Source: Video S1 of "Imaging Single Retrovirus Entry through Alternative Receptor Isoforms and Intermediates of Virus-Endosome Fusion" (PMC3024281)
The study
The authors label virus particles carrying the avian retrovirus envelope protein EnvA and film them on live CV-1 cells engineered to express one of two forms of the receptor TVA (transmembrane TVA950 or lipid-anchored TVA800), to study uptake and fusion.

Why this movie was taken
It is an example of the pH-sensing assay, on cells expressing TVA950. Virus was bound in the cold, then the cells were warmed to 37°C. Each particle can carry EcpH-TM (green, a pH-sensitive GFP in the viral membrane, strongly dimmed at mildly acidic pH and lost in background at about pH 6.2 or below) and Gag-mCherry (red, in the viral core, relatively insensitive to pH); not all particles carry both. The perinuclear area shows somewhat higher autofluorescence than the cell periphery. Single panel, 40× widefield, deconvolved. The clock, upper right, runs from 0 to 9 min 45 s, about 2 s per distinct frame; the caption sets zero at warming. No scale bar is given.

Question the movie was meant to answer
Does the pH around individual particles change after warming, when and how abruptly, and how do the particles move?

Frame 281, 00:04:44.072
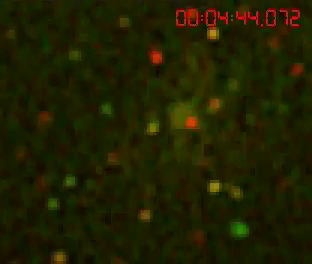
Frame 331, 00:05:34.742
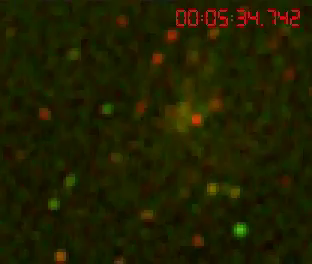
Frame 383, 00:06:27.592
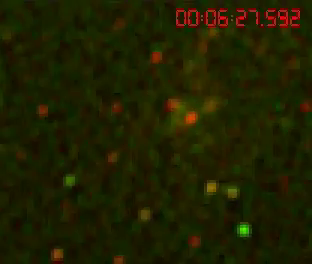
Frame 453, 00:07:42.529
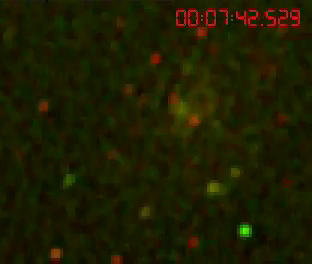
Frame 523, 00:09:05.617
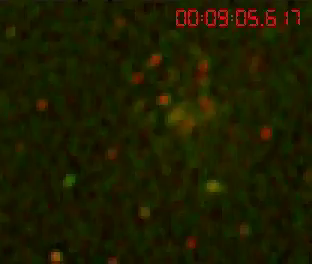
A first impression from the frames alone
A mobile mCherry-dominated particle travels outward to an EcpH-TM particle, whose signal is lost as they meet; the visitor then turns back inward. Seen: from about 5 min 21 s an mCherry-dominated particle moves outward from the perinuclear area with short reversals. By 6 min 27 s it lies right beside a particle that had held EcpH-TM for over six minutes. That EcpH-TM disappears near 6 min 24 s, and afterwards the mCherry-dominated particle turns and works its way back inward. Inference: an already acidic, virus-carrying endosome may have met and merged with a young near-neutral vesicle, giving it a sudden pH drop. This would be a nearly direct view of the merger route, which the notes raise only as a possible cause of the abrupt steps. The notes treat the event as ambiguous because of the neighbour; here the neighbour may be the cause. Caveats: the EcpH-TM particle already looks dim around 5 min 54 s to 6 min 10 s, its own Gag-mCherry is too weak to track, and the visitor's pH is unknown.

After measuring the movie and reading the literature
Virus pH signal vanishes beside an acidified neighbour
One virus particle that had glowed green for over six minutes lost its glow within about a second while a second, probably already acidified particle sat next to it, but four of the five sudden losses measured in the movie had no visible neighbour touching, so whether the touch caused the loss is untested.

First, what could not be tested. To say that contact caused this loss one would need contacts to be enriched at losses over many particles, and a marker for the acceptor endosome. Neither is possible here, and the small count that is possible speaks against a general rule: labelled contact accompanied 1 of 5 sudden losses measured in this movie.

Viruses taken up by these cells carry a green sensor that goes dark at mildly acidic pH. The first reader saw a green particle go dark as a red-dominated particle reached it, and suggested that an acidic endosome had merged with a near-neutral vesicle.

The observation holds, for one event. The green particle keeps its signal for more than six minutes, dims by about a quarter around frame 348, before the visitor arrives, and loses the rest between frames 379 and 380. The visitor stands 9-14 px away for the last eight frames: spots side by side, about 11 px apart in the last green frame. The colours are taken in sequence, so distances of moving particles are uncertain.

The visitor's history differs from the one given. It came from the lower-left periphery, passed the green particle at frame 308 without effect, paused nearer the cell centre, and returned. So loss followed 1 of 2 close approaches, though the first lasted a single frame. It is probably a particle that lost its own green over frames 160-240; two fast jumps in that track are inferred.

Four other particles lose their green equally suddenly without labelled contact. Contact is therefore not necessary. For this target it was unusual, since comparable proximity filled 1.3% of earlier times, but the case was chosen because of it, and random places and times give up to 14%. The target has almost no red label, so its fate cannot be followed, and detachment remains possible. An unquenched particle hidden against the visitor is unlikely, as the visitor gains no green; it gains no red either.

The source paper already proposes fusion of neutral virus-carrying endosomes with acidic compartments, and reports 10 of 11 losses on this receptor as faster than 2 s. It does not describe this encounter in the passages and legends read; the legend names another particle. In Fig. 1D a quenched particle sits beside one that stays green. The same virus was later shown to merge with existing Rab5 endosomes, with acidification nearly simultaneous (PMC4065388). What is left as new is a single encounter in which the neighbour carries a virion. I put contact-caused merger at about 20%.

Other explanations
(a) Merger of the target's vesicle with the visitor's acidic endosome, about 20%. For: proximity for 8 s, one-frame loss, visitor lingers then leaves, visitor's own EcpH probably already quenched. Against: 1 of 5 losses with contact; 1 of 2 approaches followed by loss; centres ~11 px apart in the last green frame; 25% dimming first; no gain in visitor mCherry (3950+-131 vs 4013+-85), although little is expected. 
(b) Target detached, or left focus, about 15%. For: no red reference survives at the site; dimming came first. Against: one-frame loss; the visitor stays sharp; the green spot LLb holds 42-43. 
(c) Target carried off unquenched and hidden against the visitor, about 3%: visitor green after the loss is ~130+-110 against ~2900. 
(d) Codec or channel artefact, about 2%: the loss is permanent and the shared dip at about frame 356 recovers; sequential channels do limit distances.

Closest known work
Nearest, opened: PMC4065388, ASLV-A in TVA950/TVA800 cells. Same: virus vesicles merge abruptly with existing Rab5 endosomes (abrupt Rab5 gain in 15 of 22 fusing particles in TVA950), and EcpH loss nearly coincides with Rab5 arrival. Differs: the acceptor is marked by Rab5, not by a quenched virion coming back to it. All that is left as new is one unproven encounter (1 event) with a second virion as the neighbour. 
Opened: PMC3024281 (source), which proposes the same general route without contact analysis. 
Not opened, abstracts only: PMC3349758 (synchronised ASLV acidification and fusion), PMC2592694 (dengue to Rab5 endosomes), PMC9359993 (kiss-and-run of Rab5 vesicles with sorting endosomes, no virus). 
My five searches showed no report of acidification on contact with another virus-carrying endosome; they cover titles and abstracts only.

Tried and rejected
Visitor mCherry gain as a sign of merging: none, and weakly informative because the target's red is mostly crosstalk. 
Residual red at the old site: almost none, but LLa also lost most of its red (2323 to ~620, then undetectable), so uninformative. 
Automatic tracking of S2: locked onto the drawn white arrowhead in its early frames, discarded and replaced by reading frames. 
Random-place null 14%: inflated by stationary red particles, an upper bound only. 
Shared glitch at about frame 356 as the cause: rejected, it recovers.

